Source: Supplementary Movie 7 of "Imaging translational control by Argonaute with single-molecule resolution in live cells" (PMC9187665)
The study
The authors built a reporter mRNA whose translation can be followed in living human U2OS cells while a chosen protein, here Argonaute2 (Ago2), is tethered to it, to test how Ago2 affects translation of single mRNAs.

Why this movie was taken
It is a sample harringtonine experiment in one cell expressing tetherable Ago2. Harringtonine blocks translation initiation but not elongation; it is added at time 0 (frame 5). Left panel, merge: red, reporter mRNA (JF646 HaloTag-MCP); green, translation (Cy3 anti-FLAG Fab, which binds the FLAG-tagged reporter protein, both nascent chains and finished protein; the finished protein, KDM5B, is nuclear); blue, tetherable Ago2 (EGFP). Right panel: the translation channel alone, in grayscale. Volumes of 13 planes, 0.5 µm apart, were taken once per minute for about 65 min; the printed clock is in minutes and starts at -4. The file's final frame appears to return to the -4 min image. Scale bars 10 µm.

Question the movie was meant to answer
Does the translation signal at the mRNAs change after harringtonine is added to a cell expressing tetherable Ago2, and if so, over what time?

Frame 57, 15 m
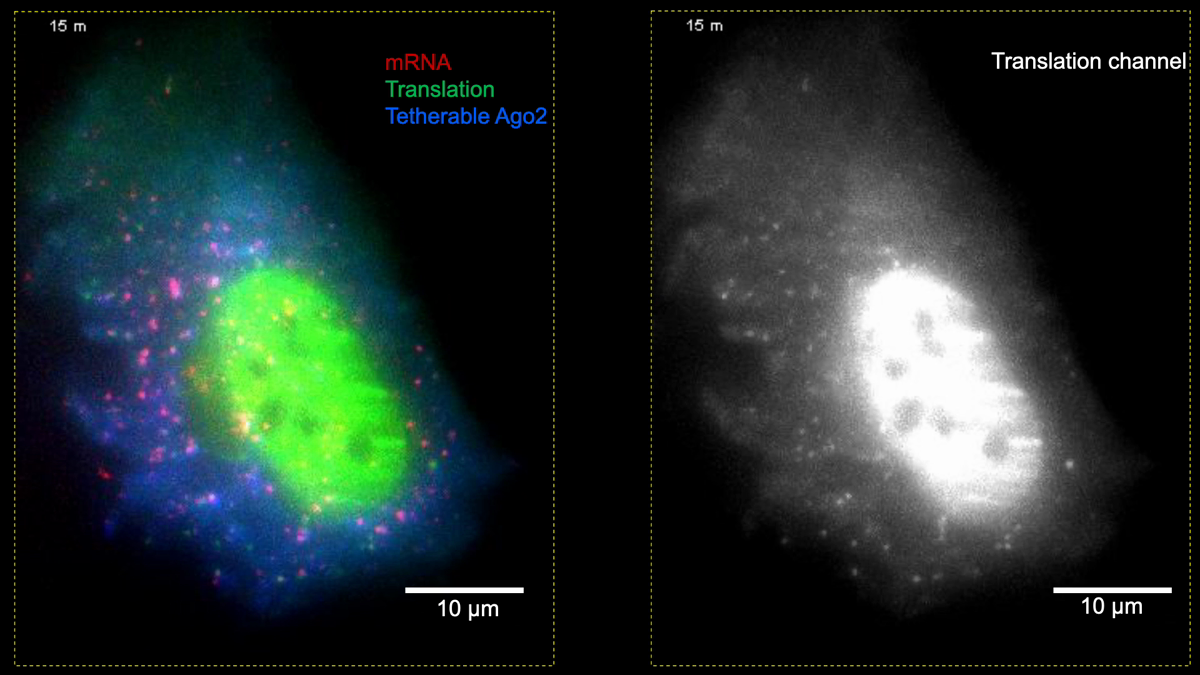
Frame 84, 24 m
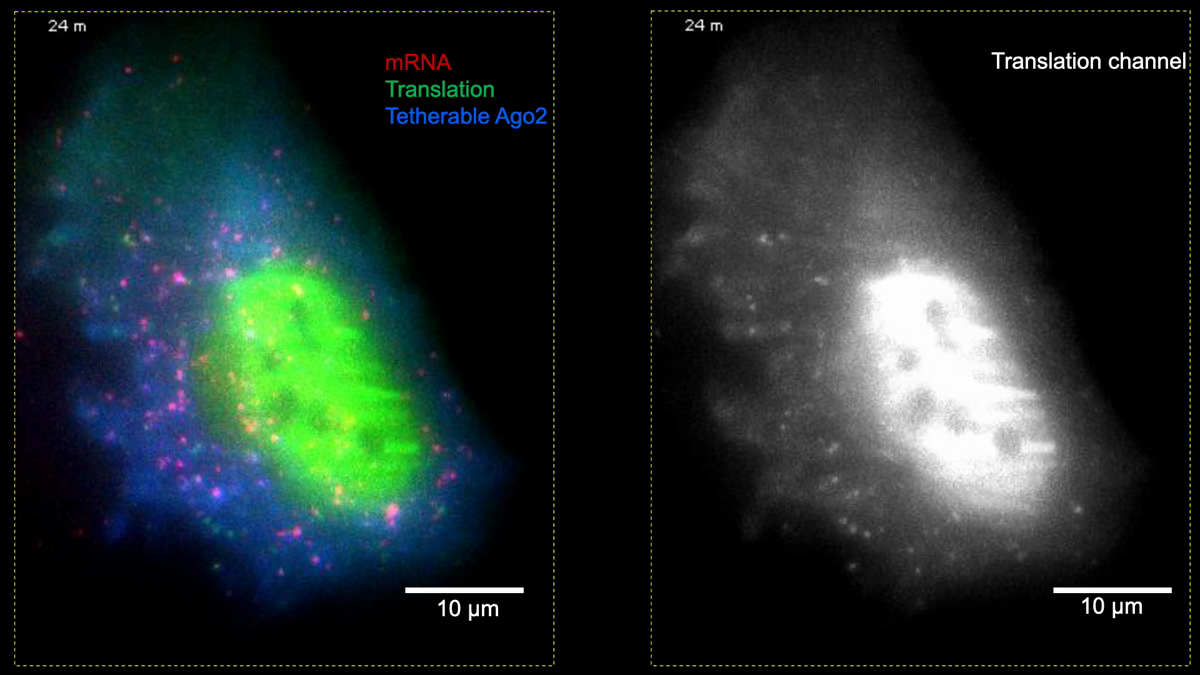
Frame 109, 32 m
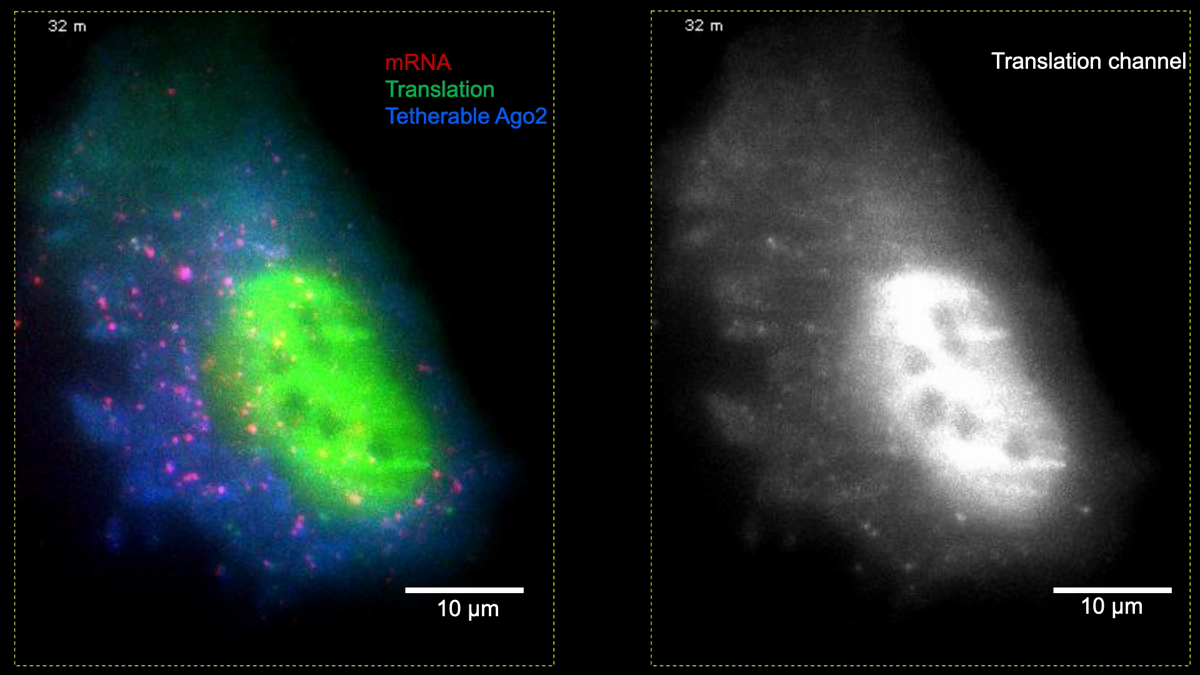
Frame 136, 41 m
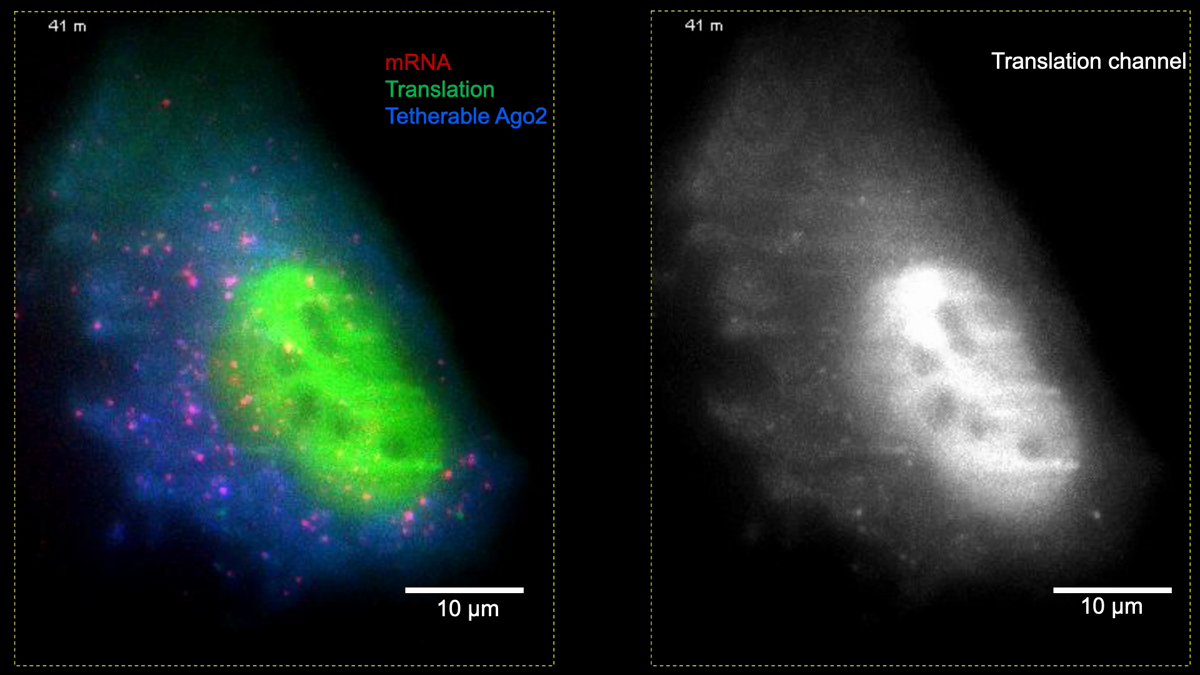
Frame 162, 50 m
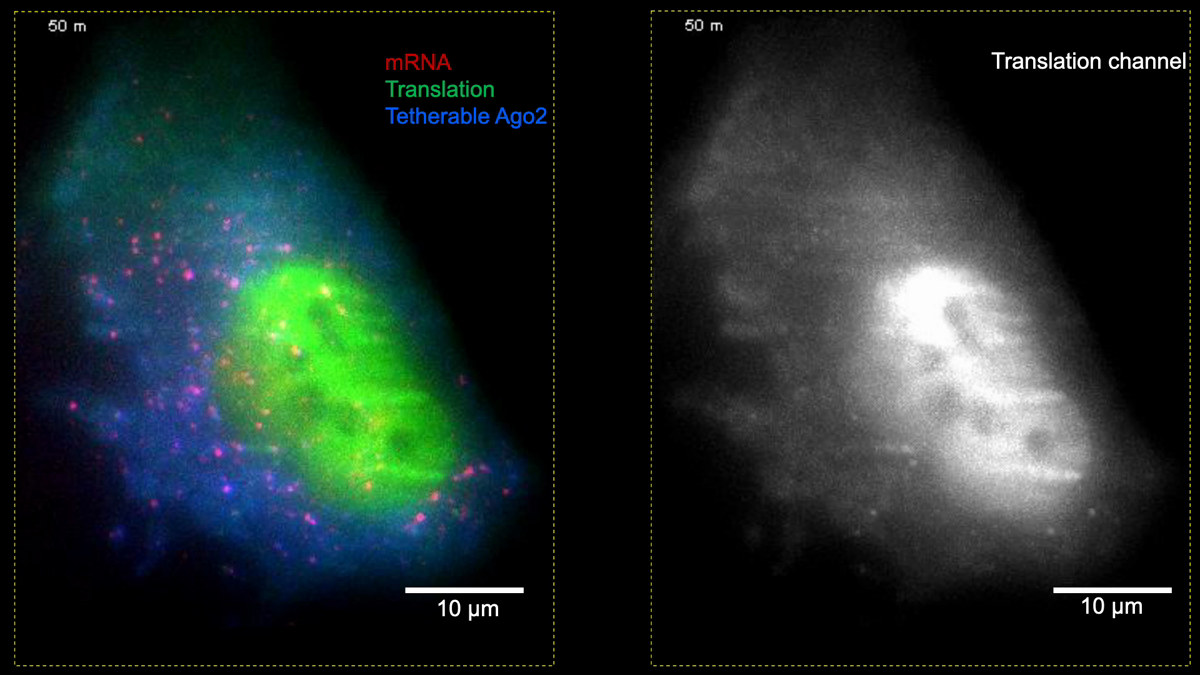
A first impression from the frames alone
A Fab band appears to slide across the nucleus relative to the nucleoli. Seen: at 15 to 24 min the band's outer end lies level with and beside the lowest dark patch, a probable nucleolus. By 27 to 32 min it lies slightly below that patch, and by 46 to 60 min clearly below it, by roughly 3 to 4 µm by eye. The nucleoli roughly keep their mutual arrangement and shift slightly the other way, so the band does not seem to be carried with the nuclear interior. The shift looks gradual. Known: actin cap fibres can indent nuclei, and nuclei can slide or roll under them. Inference: the band is a ridge or groove shaped by something outside the nucleus and anchored to the cell, and the nucleus slides or tilts past it after the cell contracts. A chromatin-bound KDM5B structure should instead move with the nucleoli. Earlier notes described the bands but not this relative motion. Caution: different bands could become visible in turn as nuclear saturation falls.

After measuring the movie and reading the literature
Sliding nuclear band may be an illumination streak
In one cell a bright stripe across the nucleus shifts about 2.6 µm relative to the nearest nucleolus over 45 minutes, but the nuclear stripes lie close to the image's horizontal axis, as do streaks seen in two of four other movies from the same one-sided-illumination microscope, so an uneven-light streak is more likely than a nucleus sliding under a fibre, though this was not tested directly.

What cannot be done comes first: the cause of the band is untested. Turning the beam or the dish, looking at raw z-planes, or labelling actin and lamina would be needed, and the beam axis is not stated in the passages I read.

The displacement itself is real, for one band in one cell. Relative to the lowest nucleolus the band moves from 0.1 µm at 16 min to 2.7 µm at 60 min, and relative to the mean of five nucleoli by 3.0 µm, while the nucleoli keep their spacing. So whatever makes the band is not carried by the nuclear interior, and a KDM5B-rich chromatin structure is unlikely.

The motion is less simple than described. In most minutes from 16 to 26, two parallel ridges are visible about 15 to 20 pixels apart; at 26 to 27 min they give way to one between them, a step of about 0.6 µm. Only later does one main ridge drift, by about 1.2 µm. Another band disappears abruptly near 32 min. The reader's caution about bands replacing each other was partly right.

A nucleus sliding beneath a fibre is not needed. Nuclear line signal peaks within 7.5 degrees of image horizontal at four of four times, while the long axis is 72 to 55 degrees. Streaks near the same axis are visible in two of four other movies, in cytoplasm. Live imaging used an inclined beam, and stripes along a one-sided beam are well documented for light sheets. A matching ridge in the mRNA channel argues against a Fab-specific structure, unless file cross-talk put it there.

Several measurements go against this reading. Movie 2's horizontal signal is weak, no stronger than Movie 1's off-horizontal peaks; Movie 3 is flat; only Movie 8's lower cytoplasm is strong. The Movie 7 cytoplasm peaks near vertical early on. The band tilts 3.5 to 10 degrees late, is weak in the EGFP channel and fades quickly outside the nucleus. At the right cytoplasmic edge red and green are not clearly correlated. A ridge pressed by an actin cable, as lamin A/C marks show in stretched cells, would also appear in two nuclear channels.

I therefore give an excitation streak about 65%, a fibre-shaped ridge or groove about 24%, and true sliding about 17%. The figures that show this experiment, Fig. 4 and Supplementary Fig. 4, plot only translation runoff. I found no paper on intranuclear HILO streaks, but the kind of artefact is known. In this cell, such bands should be checked against the beam direction before being given a biological meaning.

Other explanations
1) Actin-cap or other cytoplasmic fibre making a ridge or groove that the nucleus slides past (about 24%). For: real relative shift; an mRNA-channel ridge, as expected of a thickness change; quick fading outside the nucleus; late tilt; known fibre indentations. Against: bands lie about 55 to 70 deg off the nuclear long axis and near the image axis; streaks near the same axis in 2 of 4 other movies. Not tested: no actin or lamina label.
2) Different fixed bands becoming visible in turn as saturation falls (about 5% alone). For: two ridges coexist at 16 to 26 min and give way to one at 26 to 27. Against: after 28 min one ridge still moves about 14 px (1.2 µm).
3) Chromatin-bound KDM5B structure (under 3%): should move with the nucleoli.
4) Camera row artefact or charge smear (about 3%): the band is brighter than its neighbours, does not trail from a bright spot, shifts and tilts, and appears on two cameras. Codec cross-talk from green into red is not excluded, though red peaks about 2 px above green, so the two-camera argument is provisional.

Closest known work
Nearest opened: PMC6376877 (passages): in single-sided light-sheet imaging, objects in the beam cast stripes along it, some fluctuate in time, and they 'can lead to incorrect biological conclusions'. Same kind of artefact; differs in being a true light sheet in bead gels and zebrafish, not HILO in cultured cells. PMC8144377 (passages opened): covers HILO and TIRF, TIRF interference patterns and residual shadowing; no intranuclear streaks. PMC5730574 (passages opened), for the rival: actin-cap fibres leave indentation marks on lamin A/C after 60 min of stretching; no sliding against nucleoli in the passages read. PMC7747899 (abstract opening only): dual-view oblique plane microscopy to reduce shadow artefacts. Left as new: at most an unproven example of such streaks in a HILO movie, moving relative to nucleoli.

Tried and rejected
Green-to-red coupling test for leakage: slopes varied by place and time (0.02 to 1.13), confounded by real puncta in the cytoplasm; at the right cytoplasmic edge the red-green correlation was below its null at 2 of 3 times (-0.15 and 0.11; 0.18 against a null of 0.13 at the third), so the streak is not shown to run into cytoplasm in both channels. Blue and red projections by eye: no obvious bands, but the aligned profile found one in red. Band tilt before 17 min is not trustworthy because the tracker jumps between neighbouring ridges. Nucleolus positions before about 14 min are affected by saturation, so displacement is given from 16 min. The line-filter test has no significance estimate and could be affected by codec blocks, which favour 0 and 90 deg.

